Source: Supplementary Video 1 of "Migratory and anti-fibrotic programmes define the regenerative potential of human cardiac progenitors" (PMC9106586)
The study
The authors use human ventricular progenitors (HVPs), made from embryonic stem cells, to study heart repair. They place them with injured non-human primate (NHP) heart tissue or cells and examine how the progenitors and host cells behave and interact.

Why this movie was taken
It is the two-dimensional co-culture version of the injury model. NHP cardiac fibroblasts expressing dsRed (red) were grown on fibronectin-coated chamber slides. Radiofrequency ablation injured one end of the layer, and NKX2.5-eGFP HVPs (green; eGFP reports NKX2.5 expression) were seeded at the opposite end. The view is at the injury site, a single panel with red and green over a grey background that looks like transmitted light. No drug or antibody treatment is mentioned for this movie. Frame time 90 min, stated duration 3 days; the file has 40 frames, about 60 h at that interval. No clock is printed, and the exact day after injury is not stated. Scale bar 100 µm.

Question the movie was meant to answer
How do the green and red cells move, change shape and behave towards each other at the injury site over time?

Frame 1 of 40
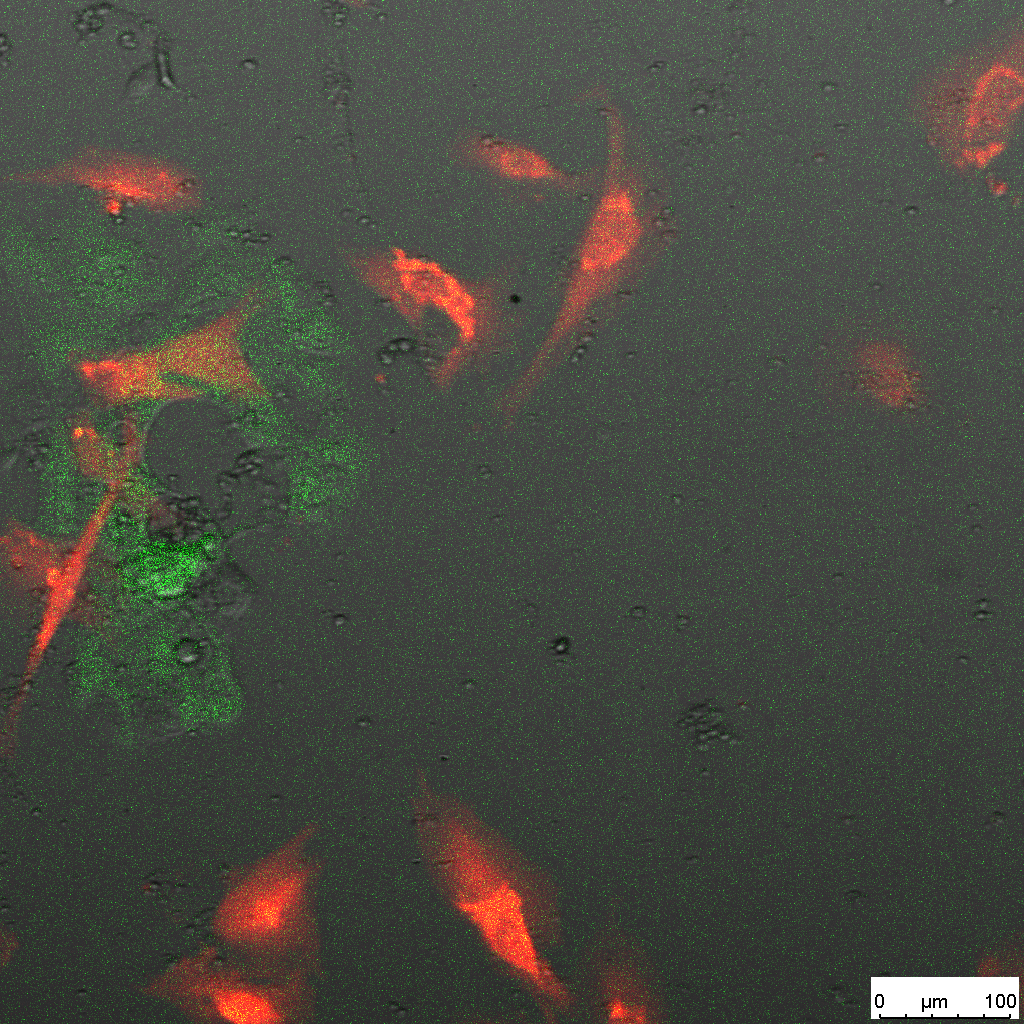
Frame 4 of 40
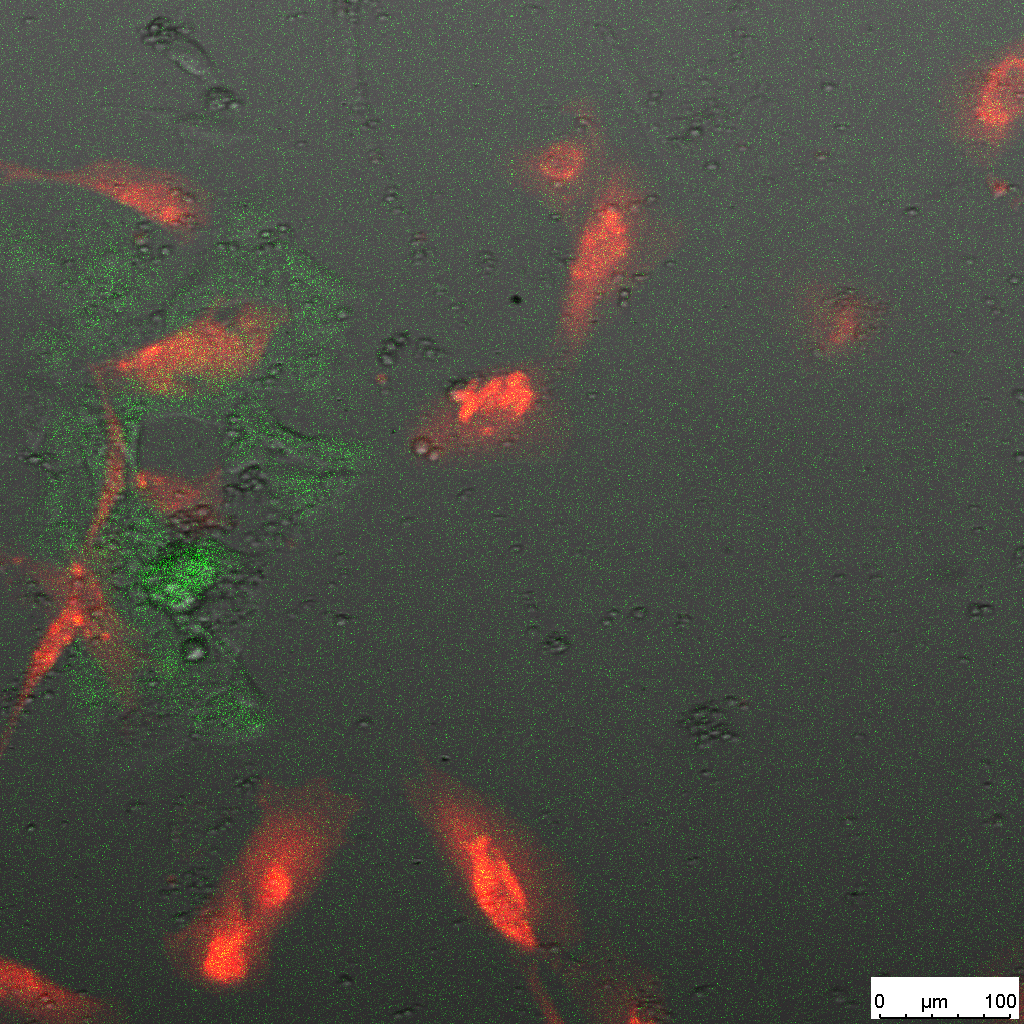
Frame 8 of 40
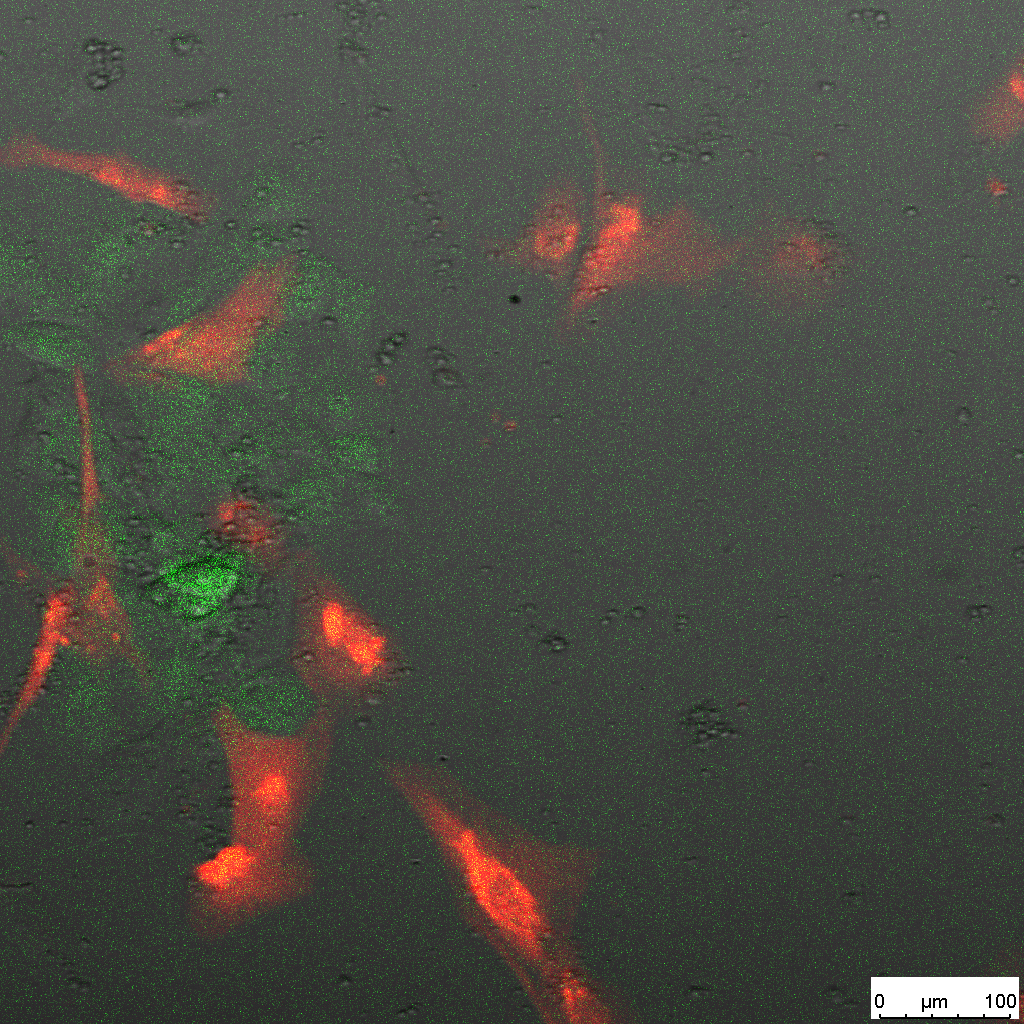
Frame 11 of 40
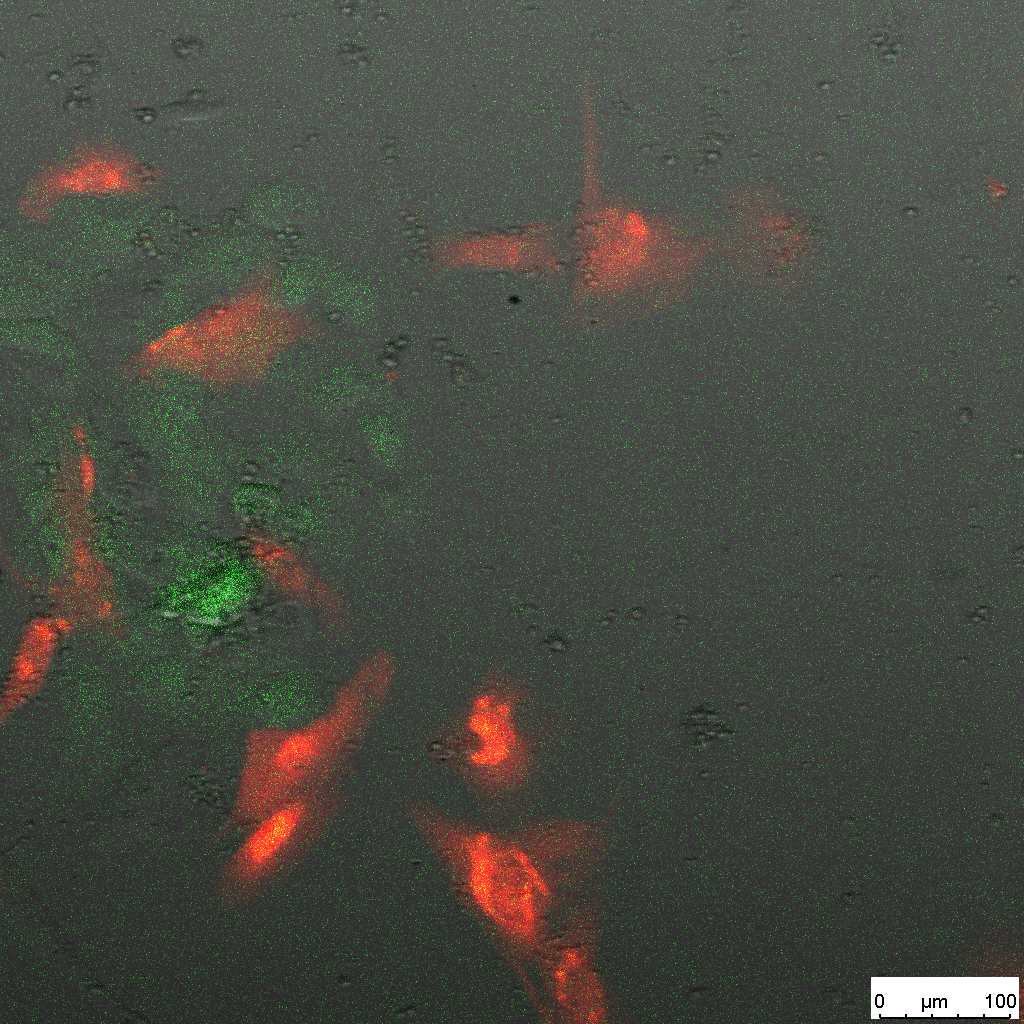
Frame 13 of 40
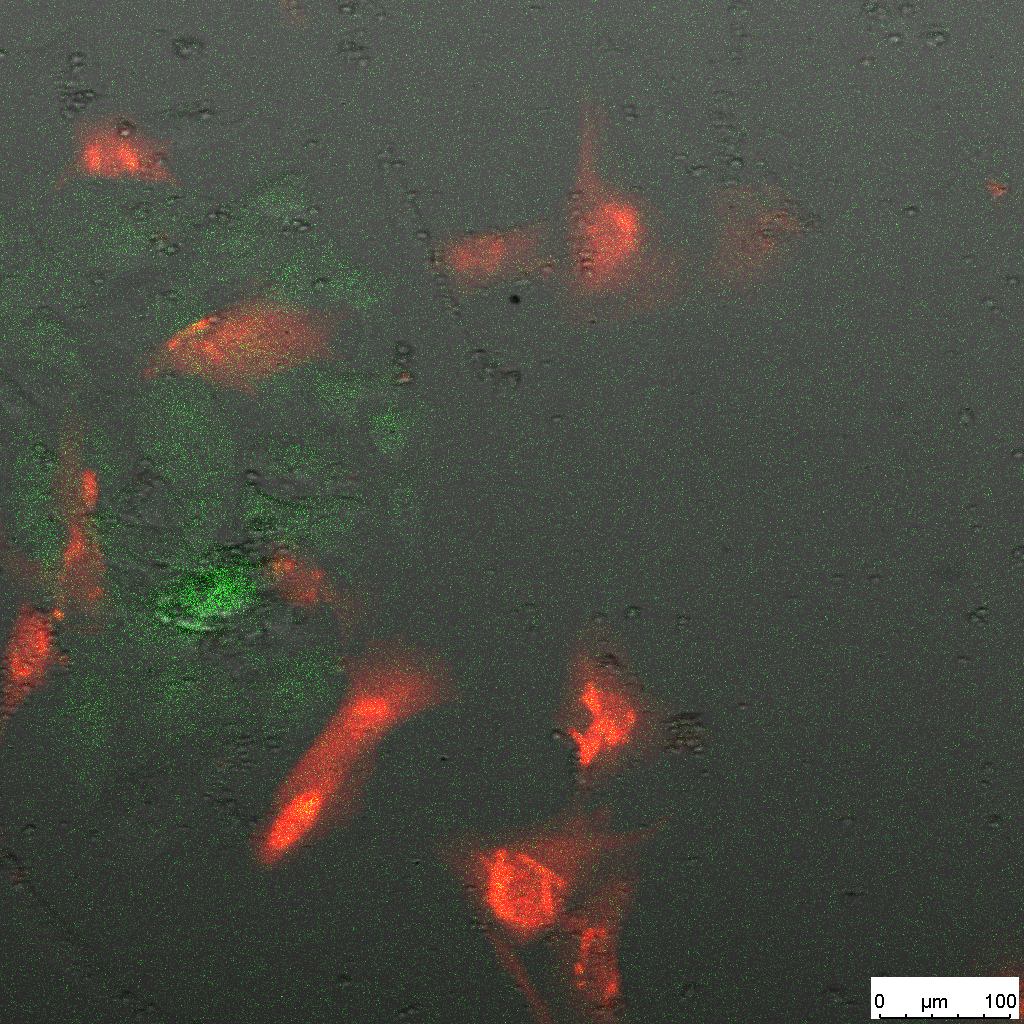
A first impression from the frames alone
HVPs clear from over a fibroblast hours before it leaves the sheet. Seen: eGFP overlaps this dsRed fibroblast at the start, fades over it by about frames 13-19, and is nearly gone by frame 21 while neighbouring HVPs keep theirs. Substantial outward travel of the body comes mostly later (frames 19-33). Inference: separation may begin with the HVPs withdrawing, opening a gap, rather than with the fibroblast fleeing. That would make exclusion a two-sided process instead of one cell type repelling the other. Alternatives are a change in relative depth, local loss of NKX2.5 reporter, or green-channel signal from dsRed itself (immature dsRed can emit green).

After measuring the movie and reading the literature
Gap opens before one fibroblast's exit
In one of two fibroblasts seen leaving a sheet of human heart progenitors, a small gap in the sheet appeared ahead of the cell and then widened back over it as it moved in, but similar gaps open where no fibroblast lies, so the film does not show that the progenitors withdraw to let it out.

What speaks against the claim comes first. It rests on one fibroblast. Of two embedded fibroblasts that leave, one shows loss of cover beyond what a static sheet predicts; the other, at the left edge, keeps the predicted cover as it goes (0.33 against 0.34), though it is clipped by the frame. A third, near the bright mound, keeps its green (4-12) from f21 to f39 and stays. A fourth, at the top, gives mixed results: cover above prediction at f19-23, mostly below at f25-35. Gaps of similar size also open where there is no fibroblast. Tests of cause (ROBO1 block, constitutive HVP label, z-stacks) cannot be done on this file.

What is seen is real. The cell starts with about twice the green of its neighbours and loses nearly all of it by f19-21, while the sheet keeps about 70%. Fibroblasts off the sheet show no such green, so it is not dsRed.

The loss has two parts. First, the whole sheet spreads and thins while total green stays roughly constant; the cell loses more than the sheet does. Second, from f10 to f17, a gap opens at its front and widens backwards under it, while the rear stays green to f18. Transmitted light agrees: in 6 of 6 frames the gap has the smooth texture of a fibroblast on bare ground, not of the sheet. HVPs are therefore probably absent there, rather than only dim.

The order is less clear. With a lenient threshold, a green-poor patch with no detectable red lies ahead of the cell at f8-10 and red enters at f11; with a strict threshold the lead disappears. Over the cell itself, clearing is concurrent with its advance, and it had already moved 55 µm by f13. Loss of cover exceeds shifted controls when counted from f10 but not from f13.

The paper numbers this cell 3 in Fig. 5b and reads the movie as fibroblast repulsion through SLIT2/ROBO1. It does not describe the gap. The nearest paper I opened, PMC5550979, reports collapse of one or both cells and gaps between Eph- and ephrin-expressing cells.

Verdict: a modest single-cell event, best explained by a spreading sheet that opens a gap into which a fibroblast moves. HVP-led withdrawal is possible at about one in five and is not shown. Many embedded fibroblasts, imaged every 10 min with an HVP membrane label and compared with fibroblast-free gaps, would decide it.

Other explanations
1. HVPs actively withdraw (about 20%). For: the green edge inside the cell moves rearward x285 (f11) to 242 (f16) while the tip advances, with one outlier at f14; the gap ahead may lead red by up to 3 frames. Against: the lead vanishes at the strict threshold; 1 of 2 exiting cells; fibroblast-free gaps.
2. The fibroblast pushes HVPs aside (about 10%). For: most widening is concurrent with entry. Against: patch ahead before red arrives, although a thin lamella too dim to see is possible.
3. Reporter loss or depth change (about 5% for phase b). Against: texture in the gap matches a fibroblast on bare ground in 6 of 6 frames. Not excluded for phase a.
4. dsRed bleed-through (under 2%): residual near 0 in off-sheet cells.
5. Bleaching or focus as main cause (under 5%): total green stable, though f4 and f18 fluctuate frame-wide.

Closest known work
Nearest opened: PMC5550979 (passages): EphB2/ephrinB1 HEK cells, local collapse of processes of 'one or both cells' and gaps at heterotypic contacts. Same: two-sided separation with gaps. Different: cells, signal, side-by-side collisions. Left as new: only that a gap ahead of an embedded cardiac fibroblast widens over it during exit, in one cell.
PMC9106586 (source, opened): same cell, framed as fibroblast repulsion.
PMC6589087 (passages opened): epithelial cells repel fibrosarcoma cells but not fibroblasts.
PMC12110144 (search opening only): spheroids push mesothelium aside. PMC11052573 (search opening only): Slit2/3 contact inhibition in Schwann cells.
Searches 19-22, 26-27, 35-36 found no paper on progenitors clearing from over a fibroblast.

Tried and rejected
Rejected: bleed-through; bleaching as main cause; reporter loss for phase b; a static sheet with the cell sliding off, from f8-f10 starts (predicted cover 0.69-0.70 at f19, seen 0.22).

Went against the finding: loss from f13 is inside control range; a static sheet from f14 predicts 0.34 cover at f20, seen 0.22, so sliding explains much of the end; fibroblast-free gaps; the left fibroblast leaves with cover as a static sheet predicts (0.33 against 0.34 at f17).

Unreliable and not used: centroids after f20 (cell merges with a neighbour); merged tracks in a check (cells 5 and 7 as single cells, '9/10') and a check (cell 2 early and late). My first version said clearing and entry were simply concurrent; a check shows a possible lead ahead of the cell.

